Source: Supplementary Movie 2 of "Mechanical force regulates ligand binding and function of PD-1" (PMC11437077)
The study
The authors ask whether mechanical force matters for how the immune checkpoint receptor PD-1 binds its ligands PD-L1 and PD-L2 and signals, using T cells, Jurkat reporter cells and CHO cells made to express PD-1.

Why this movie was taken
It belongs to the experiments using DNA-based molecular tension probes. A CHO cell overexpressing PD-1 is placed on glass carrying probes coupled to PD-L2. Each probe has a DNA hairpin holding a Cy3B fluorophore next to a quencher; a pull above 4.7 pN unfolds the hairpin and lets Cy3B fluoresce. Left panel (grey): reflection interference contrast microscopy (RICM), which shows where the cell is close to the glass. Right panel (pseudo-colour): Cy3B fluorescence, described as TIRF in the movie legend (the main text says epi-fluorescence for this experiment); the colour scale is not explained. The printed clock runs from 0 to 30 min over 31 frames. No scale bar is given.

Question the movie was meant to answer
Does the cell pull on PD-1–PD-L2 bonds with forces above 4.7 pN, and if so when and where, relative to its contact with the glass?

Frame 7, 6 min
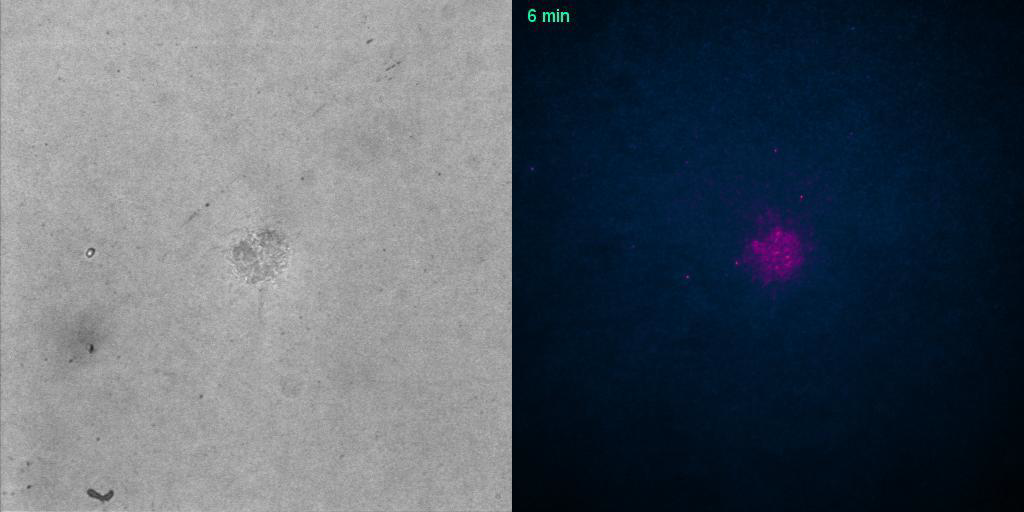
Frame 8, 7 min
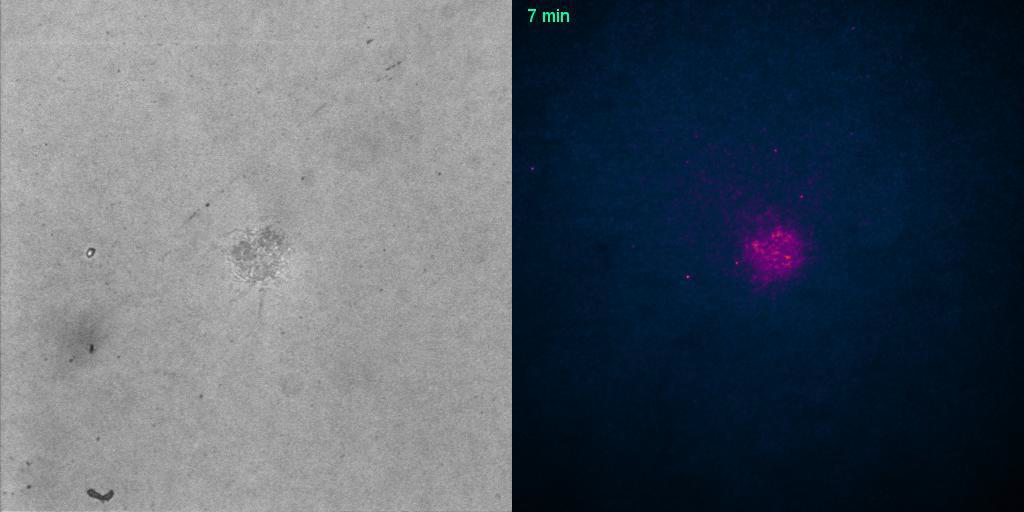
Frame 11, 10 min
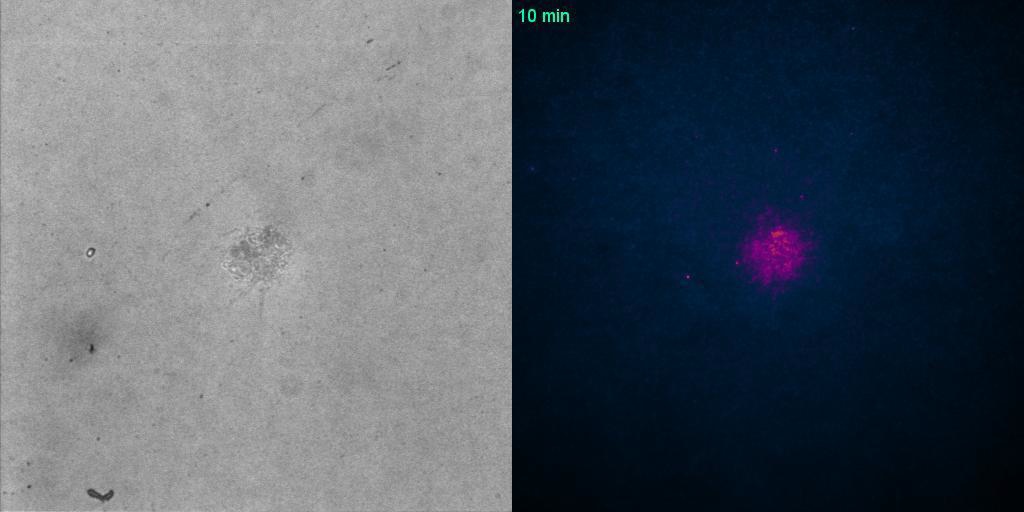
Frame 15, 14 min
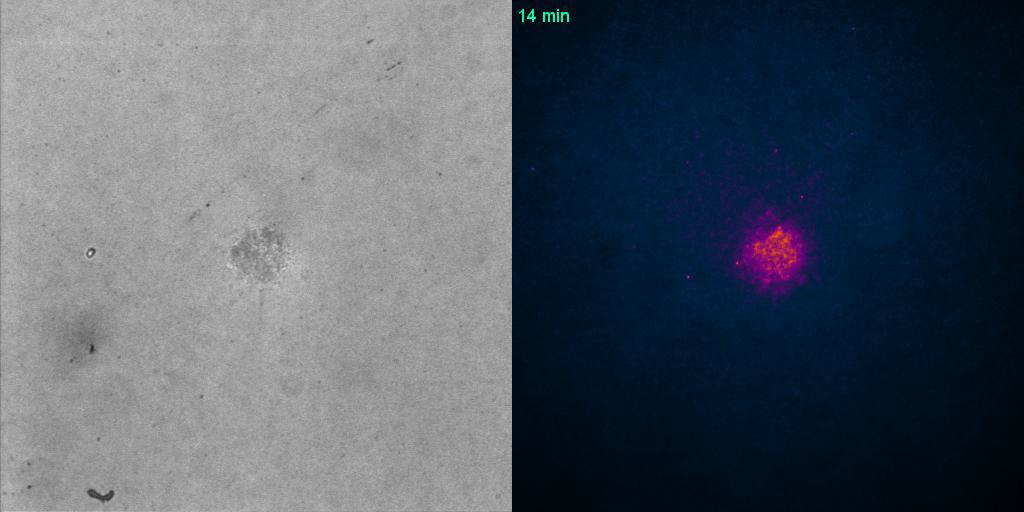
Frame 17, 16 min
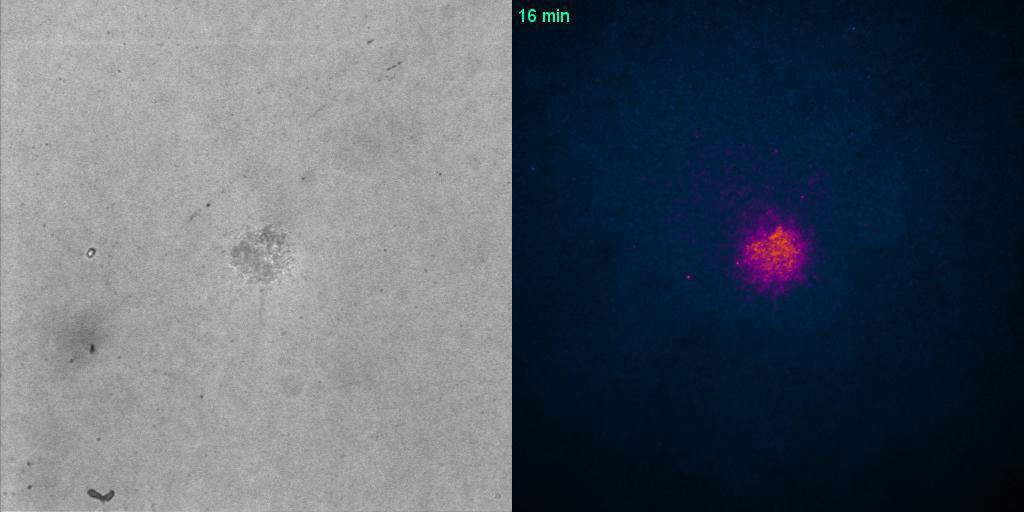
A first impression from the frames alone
PD-1 load keeps building for more than 20 min after most contact growth is done. Frames: the footprint makes much of its gain in area by about 6 min, but central Cy3B is still low then. It climbs to 30 min with no clear plateau once the shared flicker is set aside. Known: a reversible hairpin reports load at that moment, so if binding and pulling followed contact directly, Cy3B should level off soon after spreading. Inference: a slow step limits loading, such as PD-1 gathering in the contact, actin reorganizing, or the membrane tightening between attachments. The duller alternative is slow accumulation of probes left permanently open by strand or quencher loss, which would also give a steady rise.

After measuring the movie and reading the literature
PD-1 pulling signal rises long after cell spreading
In the one cell filmed, the glow that reports pulling on PD-1 kept rising for half an hour and rose more than the contact area, but the paper already plots this and the movie cannot tell growing live pull from slow build-up of permanently opened or torn probes.

This is one cell in one movie. The test that would show growing live load, a late PD-1 block or detachment, cannot be run here.

Seen: as the cell settles on PD-L2 probes its contact expands quickly, then slowly, while Cy3B beneath it keeps brightening. Intensity recovered from the pseudo-colour matches the authors' plotted MFI at r=0.99. In a fixed disc always under the cell, flicker-corrected signal rises 2.5-fold (2.4-2.8 across three colour-scale assumptions), against 1.4-1.5-fold for area. Background is flat and the brightest fixed spot fades, so illumination or bleaching does not make the rise.

Two parts of the first reader's description fail. The rise slows, from 4.9 to 1.5 units per min, and a saturating curve (about 20-30 min) fits better than a line after flicker correction, though not for the uncorrected published curve. And contact maturation is not done by 6 min: closely attached area grows another 1.5-fold and the authors' area climbs again at the end. Still, spots that never become dark in RICM brighten as much as those that do, so contact growth alone is not enough.

Untested: what the rise means. PD-1-PD-L2 bonds last at most about 0.2 s, so binding alone should equilibrate long before 20 min (inference). Either a slow cellular step loads more bonds, or opened or torn probes accumulate. The evidence splits. Between clock 17-21 and 26-30 min almost no core pixel dims (5 of 1789, none significantly), as accumulation predicts, although other late windows show small falls (53 and 171 of 1789). Core texture seemed less stable than a simulated permanent-opening null in two of four windows, but fixed puncta vary nearly as much, so turnover is not established. Blocking antibody and 12 pN probes show that endpoint signal depends on PD-1 and force, not that it is reversible. I put slow loading at about 50% and irreversible build-up at about 40%. Actin is disfavoured by the authors' reply to reviewers, whose figure marks do not fully agree with their text.

The observation is not new. Fig. S4E,F plot area and Cy3B for this movie, still rising at 35 min. The passages I read do not discuss the lag, nor that bumps in the curve follow background flicker (detrended r=0.93). No other movie repeats the experiment.

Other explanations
1. Permanently opened probes or torn Cy3B strands building up under the cell (about 40%). FOR: almost no core pixel falls from clock 17-21 to 26-30 min (5 of 1789, none at z<-3); saturating time course; three-strand probes disassemble and are internalised under HeLa cells over hours. AGAINST: other late windows do show small falls (53 and 171 of 1789 pixels, down to -7 units; 122 and 170 in block means), though these were not significance-tested; serum-free HBSS medium; flat background excludes field-wide degradation. Torn strands on a moving cell could also change texture, so turnover would not exclude them.
2. Contact growth and tightening explain everything (about 5%). AGAINST: rise in the fixed disc and in never-dark pixels.
3. Illumination, focus or display artefact (about 3%). AGAINST: flat background, fading punctum, r=0.99 with the authors' MFI, insensitivity to LUT spacing. Flicker is real: detrended S4F follows background at r=0.93, so bumps in the published curve are largely shared illumination.
4. Actin reorganisation as the slow step (sub-case of the best explanation, disfavoured). Authors told reviewers that latrunculin, Y-27632 and blebbistatin did not affect T-cell PD-1 forces, but Fig. R8B brackets mark some PD-L1/L2 comparisons significant. Not tested in CHO cells.

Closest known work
Nearest: PMC11437077 (source, opened): same cell, same two curves plotted (S4E,F). Left as new: only that the signal outpaces area, decelerates, and that curve bumps track illumination; an analysis remark, not a new phenomenon.
PMC12633340 (opened, passages): CAR T cells on 4.7 pN probes; fluorescence shortly after contact, 0-18 min time-lapse, abolished by latrunculin B. Different receptor; no slow 30-min climb in passages read.
PMC13076993 (opened, passages): PD-1 catch bonds and rupture tethers; no live tension time course found.
PMC8121797 (opened, passages): PD-1 microclusters on PD-L2 bilayers imaged at 2 min, in the c-SMAC later (10 min panel); T cells, mobile ligand, no force.
PMC10360067 (opened, passages): three-strand probe disassembly/internalisation over hours in HeLa.
PMC11610648 (opened, passages): D-DNA probe degradation in 10% FBS inflates signal by 3 h; longer and with serum.

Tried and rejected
Texture turnover as proof of reversibility: core below a simulated null in two of four windows, but fixed puncta overlap it; downgraded to inconclusive. 'No pixel falls': true for one window pair, weaker in others. Contact-age test: all entry groups start with 14-32 units, mostly halo outside the first group, and follow the same ramp; uninformative. Raw correlation versus lag: confounded by drift and fixed background. RICM darkness as local predictor: correlation decays to zero. Line versus saturating fit on uncorrected S4F: undecided.

